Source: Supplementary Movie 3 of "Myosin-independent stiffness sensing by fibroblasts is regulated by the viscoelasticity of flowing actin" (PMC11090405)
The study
The authors plate NIH 3T3 mouse fibroblasts on fibronectin-coated silicone gels of different stiffness, block myosin-II and actin assembly with drugs, and measure the pulling force on the gel and the movement of F-actin, to ask what each contributes to stiffness sensing.

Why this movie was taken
It is the actin-flow recording for cells treated with both blebbistatin (20 µM, myosin-II inhibitor) and CK666 (100 µM, Arp2/3 inhibitor). SNAP-tagged actin is sparsely labelled with SiR-647 so that it appears as speckles (grey), imaged by spinning-disk confocal. Coloured overlays show flow measured by speckle tracking, from blue (0) to dark red (1.25 µm/min). Five panels, left to right, each a different cell: gels of 0.6, 1.3, 2.6, 6 and 12.7 kPa. The methods give one frame every 6 s for 3 min; no clock is printed. Scale bars are unlabelled in the movie (10 µm in the paper's related figures).

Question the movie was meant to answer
With both myosin-II and Arp2/3 inhibited, how fast does F-actin flow, where in the cell, and does this differ with gel stiffness?

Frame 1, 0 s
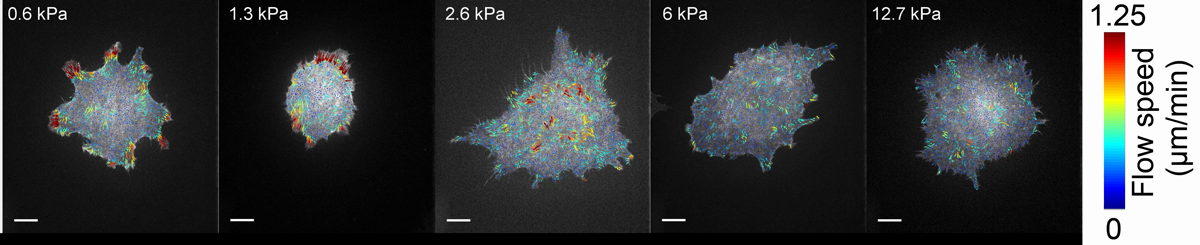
These fibroblasts carry an actin network that normally flows from the edge toward the cell centre. Actin assembly, including Arp2/3-driven branching, pushes against the membrane and drives filaments back, while myosin-II pulls them inward. Integrin adhesions to fibronectin act as a clutch, slowing the flow and passing its force to the gel. With blebbistatin and CK666 both present, the movie asks what motion remains and whether stiffness still tunes it. Formin-driven assembly, membrane tension and incomplete inhibition could all still contribute.

The network is not frozen. On 0.6 and 1.3 kPa, F-actin moves fastest at protrusion tips and in patches along the edge, reaching the top of the scale, while the interior is mostly slow. The 2.6 kPa cell instead has its fastest patches in the interior, which may be local network rearrangement or tracking error. On 6 kPa most actin creeps at well under half the scale maximum, with quicker flow in small interior clusters and some protrusions; the 12.7 kPa cell is similarly slow. The stiffer-gel cells keep spiky edges without broad lamellipodia, as in fibroblasts depleted of Arp3, which lose lamellipodia and make many filopodia (PMC7882613). The upper end of the 1.3 kPa cell, however, bears a rounded, thin veil about 6 µm wide, beside the fast flow, so sheet-like edge is not wholly absent; incomplete inhibition or a bleb could produce it. The stiffer-gel cells are about twice as spread as the 1.3 kPa cell, but one cell per stiffness only hints at a trend.

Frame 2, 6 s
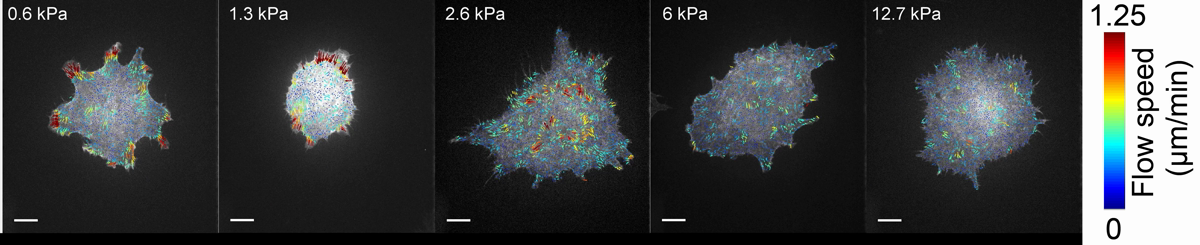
None of the five fibroblasts visibly changes shape over these 6 s, and their edges neither advance nor retract detectably. That fits the slow actin motion left under both drugs: even at the top of the speed scale, a filament would travel only about 0.12 µm in this time, too little to see here. The thin, filopodium-like spikes on the 2.6 kPa cell also persist. Their survival with Arp2/3 inhibited is compatible with bundles maintained by formins or Ena/VASP, though neither is labelled.

The flow vectors are essentially the same in both frames, including the fast interior clusters at 2.6 kPa. The map was therefore probably computed over a longer window, so its repetition is not independent evidence that those clusters are sustained flow, and tracking error remains possible. The overall brightness shifts at 1.3 and 2.6 kPa look like display scaling, not actin gain or loss.

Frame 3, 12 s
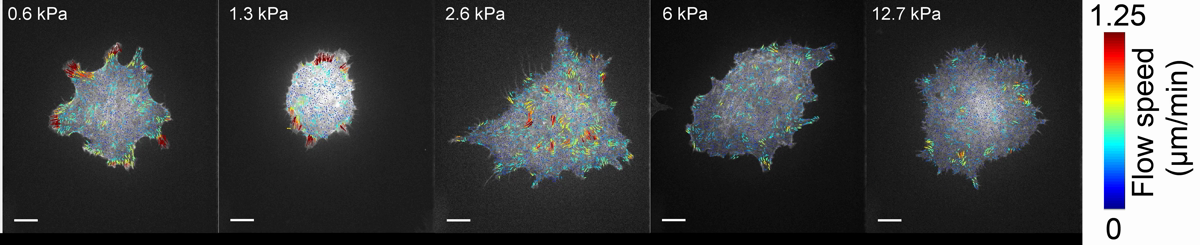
The fast actin motion now separates into a persistent kind and a transient kind. On 0.6 and 1.3 kPa, F-actin stays near the top of the scale at several of the same protrusion tips and along the same stretch of edge, although individual patches strengthen or fade. Repeated fast motion there fits continuing retrograde flow, probably driven by Arp2/3-independent assembly and membrane tension, against a weakly engaged clutch on soft gel.

In the 2.6 kPa cell, by contrast, most fast interior clusters have vanished, shifted or changed orientation within 6 s, while the cell outline and thin spikes hold. Coherent inward flow should not rearrange so quickly, so brief local network movements or speckle mismatches are likelier. On 6 and 12.7 kPa, actin remains mostly slow, with a few faster patches newly appearing near the 12.7 kPa cell's margin.

The map does update, so the earlier repetition did not show that these clusters lasted.

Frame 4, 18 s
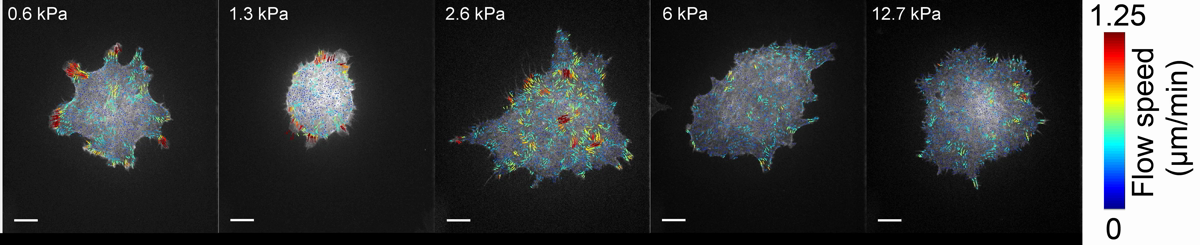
On the two softest gels, the fibroblasts keep moving F-actin fastest at the same protrusion tips and edge patches, still near the top of the scale. In 6 s the edge would move too little to see, but since 0 s the tip of the upper 0.6 kPa protrusion and the rounded veil of the 1.3 kPa cell have each crept back by about 0.4 µm. Fast flow under a slowly receding edge suggests that assembly there falls a little short of rearward flow, with little grip from the adhesion clutch, although assembly and adhesion are not measured here.

The 2.6 kPa cell rearranges its interior motion again. The fast site on one side has faded, and a strong central cluster runs nearly crosswise to the one close by before. A neighbouring area stays fast but with mixed directions, so that region may be persistently mobile without flowing coherently. With myosin-II inhibited, local filament turnover or intracellular jostling could do this, as could speckle mismatches. Some actin at this cell's margin and one protrusion tip also speeds up, so its fast motion is not purely interior.

On 6 and 12.7 kPa, actin remains mostly slow.

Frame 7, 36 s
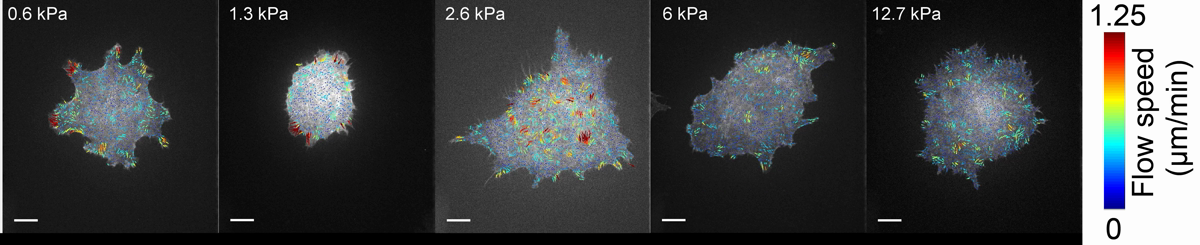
The 1.3 kPa fibroblast pushes out a small rounded lobe at one corner of its lower end between 18 and 36 s, partly filling the notch beside the lower spike, and F-actin inside it moves near the top of the scale. The edge there advances by nearly 1 µm, so assembly locally outpaces rearward flow even with CK666 present; residual Arp2/3, formins or a pressure-driven bleb could all do this. The fast stretch along its upper edge meanwhile shrinks.

At 0.6 kPa, F-actin stays fast at two neighbouring protrusions, while a tip on the opposite side slows. Each protrusion probably has its own changing balance of residual assembly, membrane tension and adhesion grip, though the map alone cannot separate these.

The 2.6 kPa cell's central cluster lasts at least 6 s, then disappears as others arise elsewhere. The previously mobile neighbouring area slows and then regains a strong cluster, so it may be recurrently mobile without sustained inward flow. Higher background at 36 s makes speckle mismatches likelier. Marginal motion on one side is steadier.

Actin on 6 and 12.7 kPa stays mostly slow, although one small interior site at 12.7 kPa is repeatedly faster. Fast peripheral flow is thus still most evident on soft gels, in one cell each.

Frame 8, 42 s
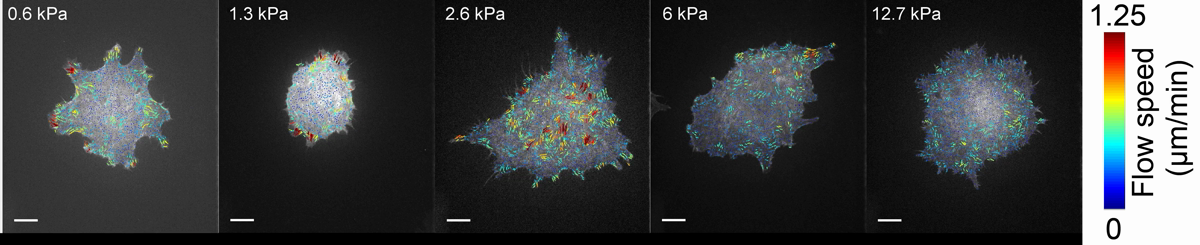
In the 2.6 kPa fibroblast, interior F-actin stays mobile but still does not settle into one inward stream. Two small interior sites remain fast with similar orientation, others slow or vanish, and a strong cluster appears nearby with vectors at a steep angle to its neighbours. This occurs although the background has dropped, so the higher background blamed at 36 s cannot be the main cause; local network rearrangement and speckle mismatches both remain possible.

At this cell's edge, actin in the long pointed protrusion keeps moving along its axis and speeds up moderately, a previously slow small projection also quickens, and two nearby sites slow. Each protrusion probably shifts its own balance of residual assembly and adhesion grip.

At 0.6 kPa, the two neighbouring protrusions stay fast but over clearly smaller areas, and the upper tip slows. At 1.3 kPa, a few fast patches return along the upper edge while those in the lower lobe and spike shrink. On 6 kPa, the fast patch at the base of the upper protrusion grows and strengthens, which shows that stiff gel does not exclude rapid flow, although most actin at 6 and 12.7 kPa remains slow.

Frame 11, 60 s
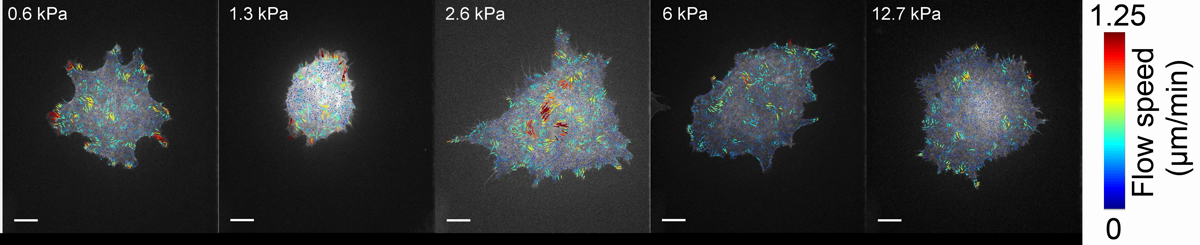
The 2.6 kPa fibroblast moves F-actin fast around a ring at its centre. At 48 s, top-of-scale vectors point like spokes around a round patch roughly 8 µm across that has almost no tracked speckles of its own; by 54 s the ring is broken, and at 60 s only part remains while a strong cluster stands beside it. Radial motion could mean that the network is drawn toward, or pushed away from, one spot, but the vectors carry no heads, and false matches around a poorly tracked patch would look similar. Its pointed protrusion slows.

At 0.6 kPa, F-actin in one slender protrusion accelerates over about 12 s from moderate to near the top of the scale, along the protrusion's axis, while a small tip elsewhere slows. Of the two neighbouring fast protrusions, one stays fast while the other dips and recovers. Such local ramps probably reflect adhesion grip loosening or residual assembly rising; the edge moves too little in this time to decide. A central patch also quickens and eases in place.

At 1.3 kPa, fast flow fades at one end and persists around the other. On 6 kPa, the upper protrusion eases at 48 s, quickens again at its base and tip at 54 s, then slows, so its motion recurs. A site near one 12.7 kPa protrusion stays fast at 48-54 s, then slows.

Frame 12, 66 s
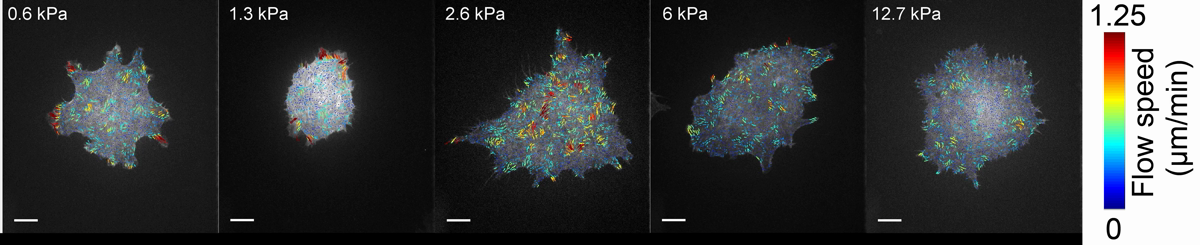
The 2.6 kPa fibroblast's interior F-actin becomes more widely mobile without organising into inward flow. Moderate-to-fast motion now dots much of the interior in mixed directions. One strong cluster holds its place and orientation from 60 s, a neighbouring one shrinks, the last of the central ring disappears, and two new clusters arise nearer the lower margin. Successive maps probably share speckle data, so a cluster that lasts 6 s is not yet shown to be real local movement. The broad speckling coincides with another drop in background, so changed speckle detection may explain much of it. Under blebbistatin, a contractile surge would be an unlikely cause.

This cell's pointed protrusion quickens again after slowing, as does the tip at its top, while a lower projection slows. Its edge flow is therefore also intermittent.

At 0.6 kPa, the two neighbouring side protrusions and the slender one all stay fast, and the central patch fades. At 1.3 kPa, fast flow returns along the end where it had weakened. Brief faster patches on 6 and 12.7 kPa relocate while most actin there stays slow.

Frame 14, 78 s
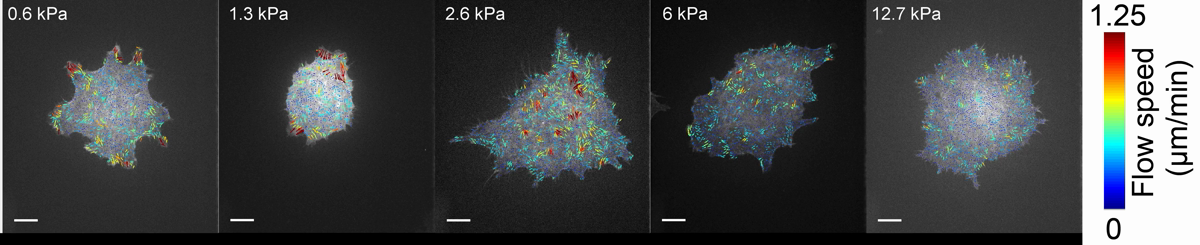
The soft-gel fibroblasts redistribute their peripheral F-actin flow over 12 s without visibly reshaping. At 0.6 kPa, actin in the previously fast side protrusions slows to mid-scale by 78 s, while two tips along the upper edge accelerate to near the top of the scale and a third stays fast. At 1.3 kPa, fast flow at one end dips at 72 s, then spreads further along the adjoining edge as the opposite end stays active. Such separate timing favours local changes in assembly or adhesion grip over one cell-wide driver, though neither is measured.

The 2.6 kPa cell's interior clusters keep reorganising, with a strong new one nearer one flank, while actin in its pointed protrusion slows.

On stiff gel, most actin remains slow. Still, a 6 kPa margin patch keeps a moderate speed, and actin beside a 12.7 kPa protrusion quickens and then partly slows, so weaker edge motion can last several frames there. The 12.7 kPa spikes also persist, and its brighter background at 78 s does not indicate actin gain.

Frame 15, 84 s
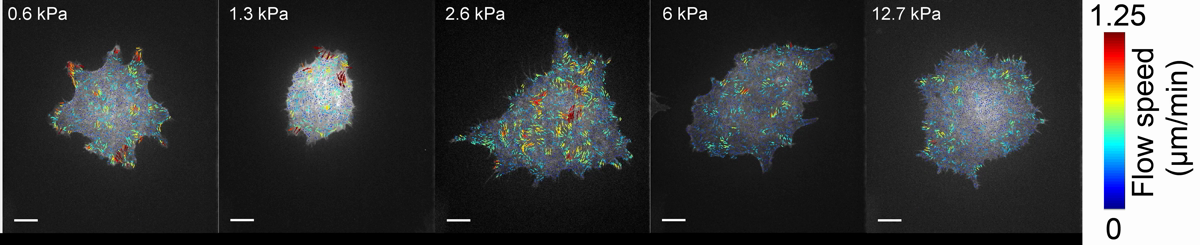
The 0.6 kPa fibroblast shifts its fastest edge flow to its bottom protrusion, where F-actin surges to the top of the scale across a broad patch reaching into the cell. The upper side protrusion also quickens, with fast motion extending down its flank, and two upper tips stay fast. At 1.3 kPa, by contrast, actin slows at the lower end that had stayed active and remains near the top of the scale along part of the upper edge. Rises and falls at separate sites fit local changes in assembly or adhesion grip, although the speed map cannot tell these apart.

The 2.6 kPa interior loses its strong upper cluster and keeps fast sites lower down, again without a common inward direction.

At 6 kPa, the moderate margin flow largely subsides, including at the upper protrusion, and a small interior patch quickens. At 12.7 kPa, actin in a short side projection rises from near zero to just under mid-scale while its thin spikes persist; motion beside the lower protrusion continues over a smaller area. Stiff-gel edges can thus still move actin, but more slowly than the fastest soft-gel sites.

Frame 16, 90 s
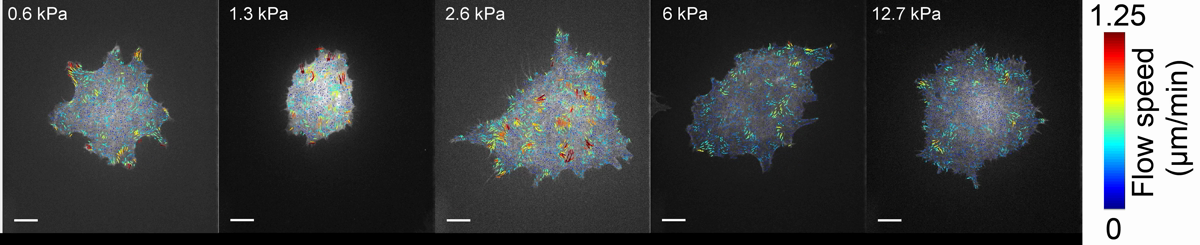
The 2.6 kPa fibroblast speeds up F-actin around the base of its pointed protrusion while actin toward the tip slows. Flow driven mainly by tip assembly would not readily give that pattern, so the base is probably moving with the adjacent interior network or gripping the gel less.

In the interior, several sites stay active over 6 s: one in the upper interior narrows but speeds up, and another nearer the lower margin grows to the top of the scale. The strongest earlier cluster almost disappears. Loosely coupled network patches moving locally are plausible, but there is still no shared inward direction, and persistence over one step, through maps that probably share data, does not exclude mismatches.

At 0.6 kPa, one upper side protrusion stays fast over a smaller area while others ease, and the bottom surge largely collapses; at 1.3 kPa, the fast edge stretch breaks into smaller patches. Actin at the 6 kPa upper protrusion quickens again, but most actin there and at 12.7 kPa remains slow.

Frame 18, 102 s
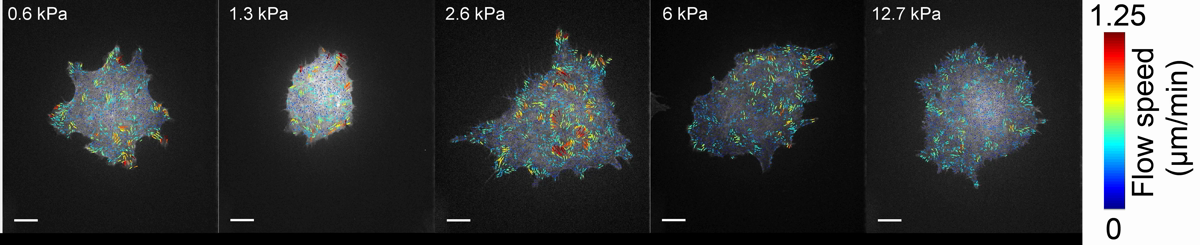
The 2.6 kPa fibroblast keeps one interior region highly mobile, but its F-actin does not hold a direction. The site near the lower margin stays at the top of the scale throughout these 12 s, while its vectors swing from steep to leaning the opposite way. The upper interior site broadens at 96 s, then slows by 102 s. Place is thus better conserved than direction, which suits a loosely anchored network patch being jostled better than steady transport; repeated speckle mismatches in a hard-to-track region could look similar. At the tip of this cell's upper protrusion, actin builds up stepwise toward the top of the scale, more like edge flow on the softer gels.

Peripheral flow keeps changing sites. At 0.6 kPa, actin in the fast upper side protrusion slows by 96 s, while the opposite lower flanks quicken by 102 s. At 1.3 kPa, the fastest motion shifts to the lower end, then returns partly to the upper edge.

At 6 kPa, motion spreads near the upper protrusion and reaches the top of the scale at a few points, so stiff gel does not simply suppress flow. A fast patch present at 90-96 s on 12.7 kPa vanishes by 102 s, leaving that cell mostly slow.

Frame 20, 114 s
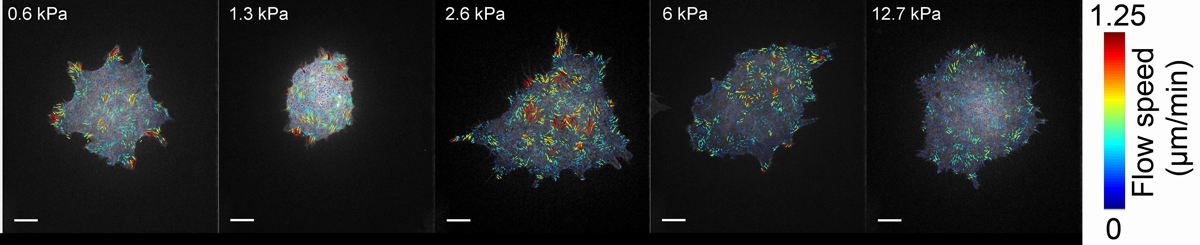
The 2.6 kPa fibroblast keeps F-actin fast at the tip of its upper protrusion through all these frames, its first sustained edge site, while the network behind stays disordered. Its central interior site grows and stays fast, the one nearer the lower margin fades and another arises on the opposite flank; even the recurrent interior sites have limited lifetimes. Actin near the pointed protrusion's tip also accelerates stepwise, so residual tip assembly may contribute at both edges.

At 0.6 kPa, actin at the tip of the slender lower protrusion stays fast, and fast motion then appears along the concave edge at its base at 108 s and strengthens by 114 s, with vectors following the curved edge. Concave edges usually span between adhesions, so a cable of actin sliding along that free edge is plausible, although adhesion is unlabelled. The broad side protrusion also regains fast flow. Two interior clusters in the same cell peak at 108 s, then fade or slow. At 1.3 kPa, the upper end speeds up first and the lower end follows.

On 6 kPa, moderate motion drops near the upper protrusion, then recovers as interior patches quicken. The 12.7 kPa network remains slow.

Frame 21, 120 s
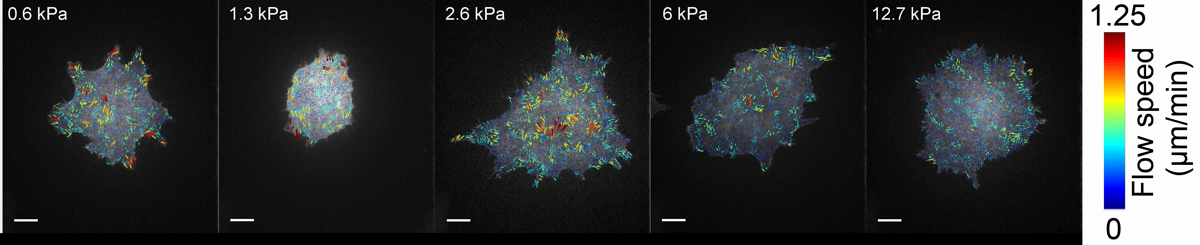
The 2.6 kPa fibroblast's interior F-actin quiets over most of the upper cell but stays highly mobile at its centre. Fast clusters in the upper interior and along the adjoining edge fade or slow sharply within 6 s. The central cluster remains near the top of the scale in nearly the same place, and a smaller flank site also persists. At both, the vectors now fan across several directions. This again fits locally mobile network patches without a shared inward pull, as expected with myosin-II inhibited. The brighter background may have altered speckle detection, so the broad quieting need not be wholly biological. Projections along the lower margin quicken only modestly, and the outline and thin spikes hold.

At 0.6 kPa, several protrusion tips stay fast while the upper side one eases. Fast motion at 1.3 kPa shrinks at the upper end and persists lower down. At 6 kPa, an interior patch stays fast over a smaller area, and moderate flow continues near the upper protrusion; the 12.7 kPa network remains mostly slow.

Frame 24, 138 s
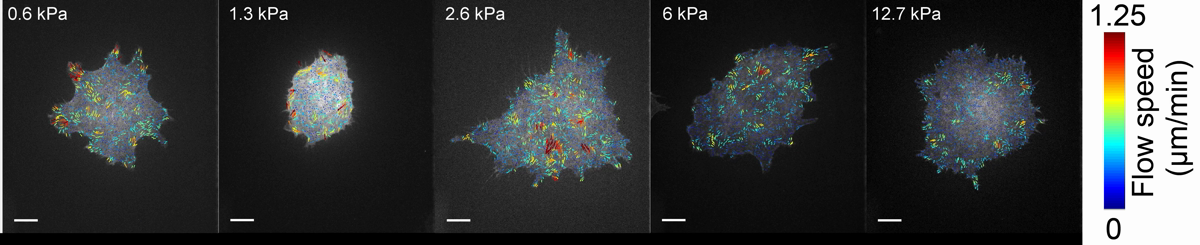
The fibroblasts on the softest and stiffest gels both speed up F-actin locally, but to different extents. At 0.6 kPa, actin in the upper side protrusion builds up stepwise over 18 s to the top of the scale, and the lower one follows. The bottom protrusion stays fast until 132 s and then slows. This again suggests residual assembly or adhesion grip changing separately in each protrusion.

At 12.7 kPa, actin at one margin site stays moderate at 126-132 s and jumps to near the top of the scale by 138 s, and two sites nearer the lower flank are faster too. Stiff gel thus permits local bursts, although they are small and most of the network remains slow.

At 2.6 kPa, the central cluster breaks up by 126 s and fast motion regrows nearer the lower margin, so even that durable site was temporary. At 6 kPa, the interior patch fades by 132 s and another appears nearer the upper edge.

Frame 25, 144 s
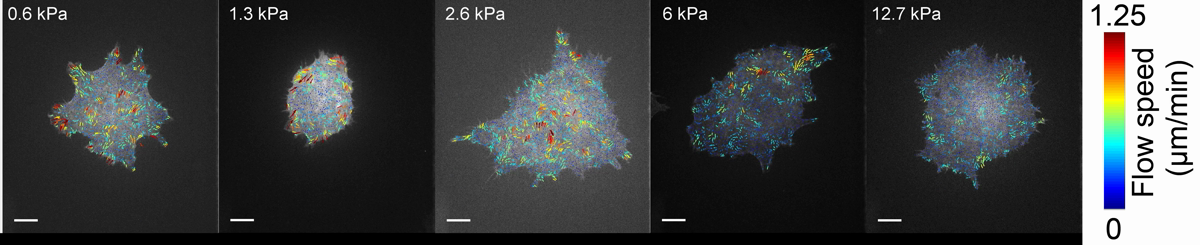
On 6 kPa, the fibroblast now drives fast F-actin motion through much of its upper protrusion, where actin was mostly moderate at 138 s and now reaches the upper part of the scale, with many vectors lying along the protrusion. This site has moved actin repeatedly, so a real local rise in assembly or loosening of adhesion grip is likelier than an isolated mismatch. Stiff gel therefore does not prevent fast edge flow. At 12.7 kPa, however, the margin site that had ramped up slows within 6 s.

At 2.6 kPa, the strongest interior cluster shrinks while its smaller neighbour persists and smaller fast sites appear toward the pointed protrusion, still without a common direction. Actin quickens at the upper protrusion's tip and along the pointed one, although a brighter background may affect tracking.

At 0.6 kPa, the paired side protrusions diverge again: the upper slows and the lower stays fast. At 1.3 kPa, fast motion strengthens along the upper edge. Outlines hold.

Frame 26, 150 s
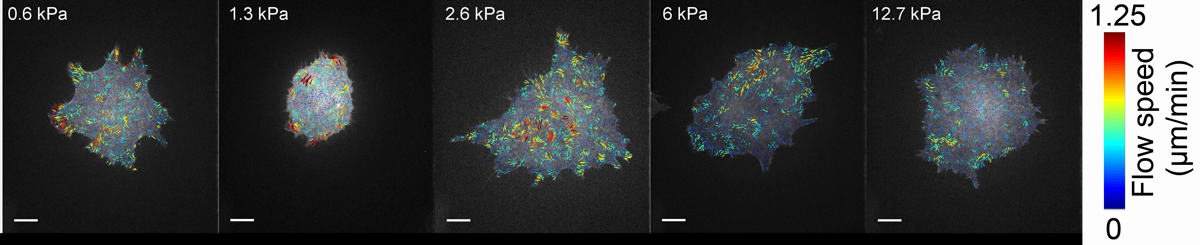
On 6 kPa, the fibroblast spreads fast F-actin motion along its upper flank: a broad strip there now moves at the middle to upper part of the scale, with many vectors roughly parallel, while actin in the upper protrusion falls back to mid-scale. Parallel motion over such a strip looks more like a piece of network sliding together than scattered mismatches, and shows that flow on stiff gel can reach well inside the edge.

The 2.6 kPa cell keeps three strong interior sites from 144 s and adds smaller fast spots among them and toward the pointed protrusion. Neighbouring vectors still lie at steep angles to each other, so weakly coupled network patches shifting locally fit better than inward transport. The background darkens, and the maps probably share data, so detection and mismatch remain possible causes. Actin slows at the pointed protrusion's tip but stays moderate at its base, while a small lower projection quickens, so edge and interior are not driven in step.

At 1.3 kPa, fast flow strengthens along the upper edge and at the lower spike and persists at a patch on the upper flank. The lower side protrusion at 0.6 kPa stays fast, and 12.7 kPa remains mostly slow.

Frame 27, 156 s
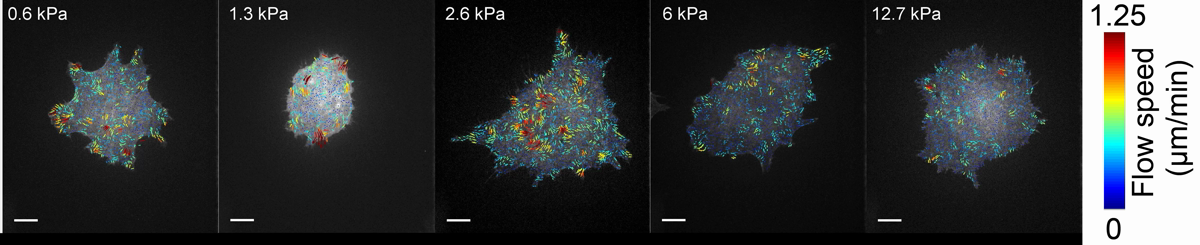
The 2.6 kPa fibroblast now mobilises a connected tract of its interior F-actin. Fast sites that were separate at 150 s join moderate-to-fast motion into one curved tract from the upper interior down to the side near the pointed protrusion, the largest continuous fast area so far, while sites on the opposite side largely slow. A small upper-interior patch expands to the top of the scale within it, and actin at a previously slow spot on the adjoining edge quickens. Vectors along the tract still lie at mixed angles, so short-lived mechanical coupling between loosely held network patches fits better than inward transport. The background darkens sharply here, so better speckle detection may inflate the joining.

At this cell's edge, actin accelerates at the pointed protrusion's base, while one lower projection slows and another quickens, so each still changes separately.

At 0.6 kPa, the long-fast lower side protrusion eases as a spot in the upper one speeds up. At 1.3 kPa, fast flow strengthens strongly at the lower spike and shrinks on the upper flank. The 6 kPa flank strip and interior quieten, while a small 12.7 kPa margin site becomes fast; most actin on both stays slow.

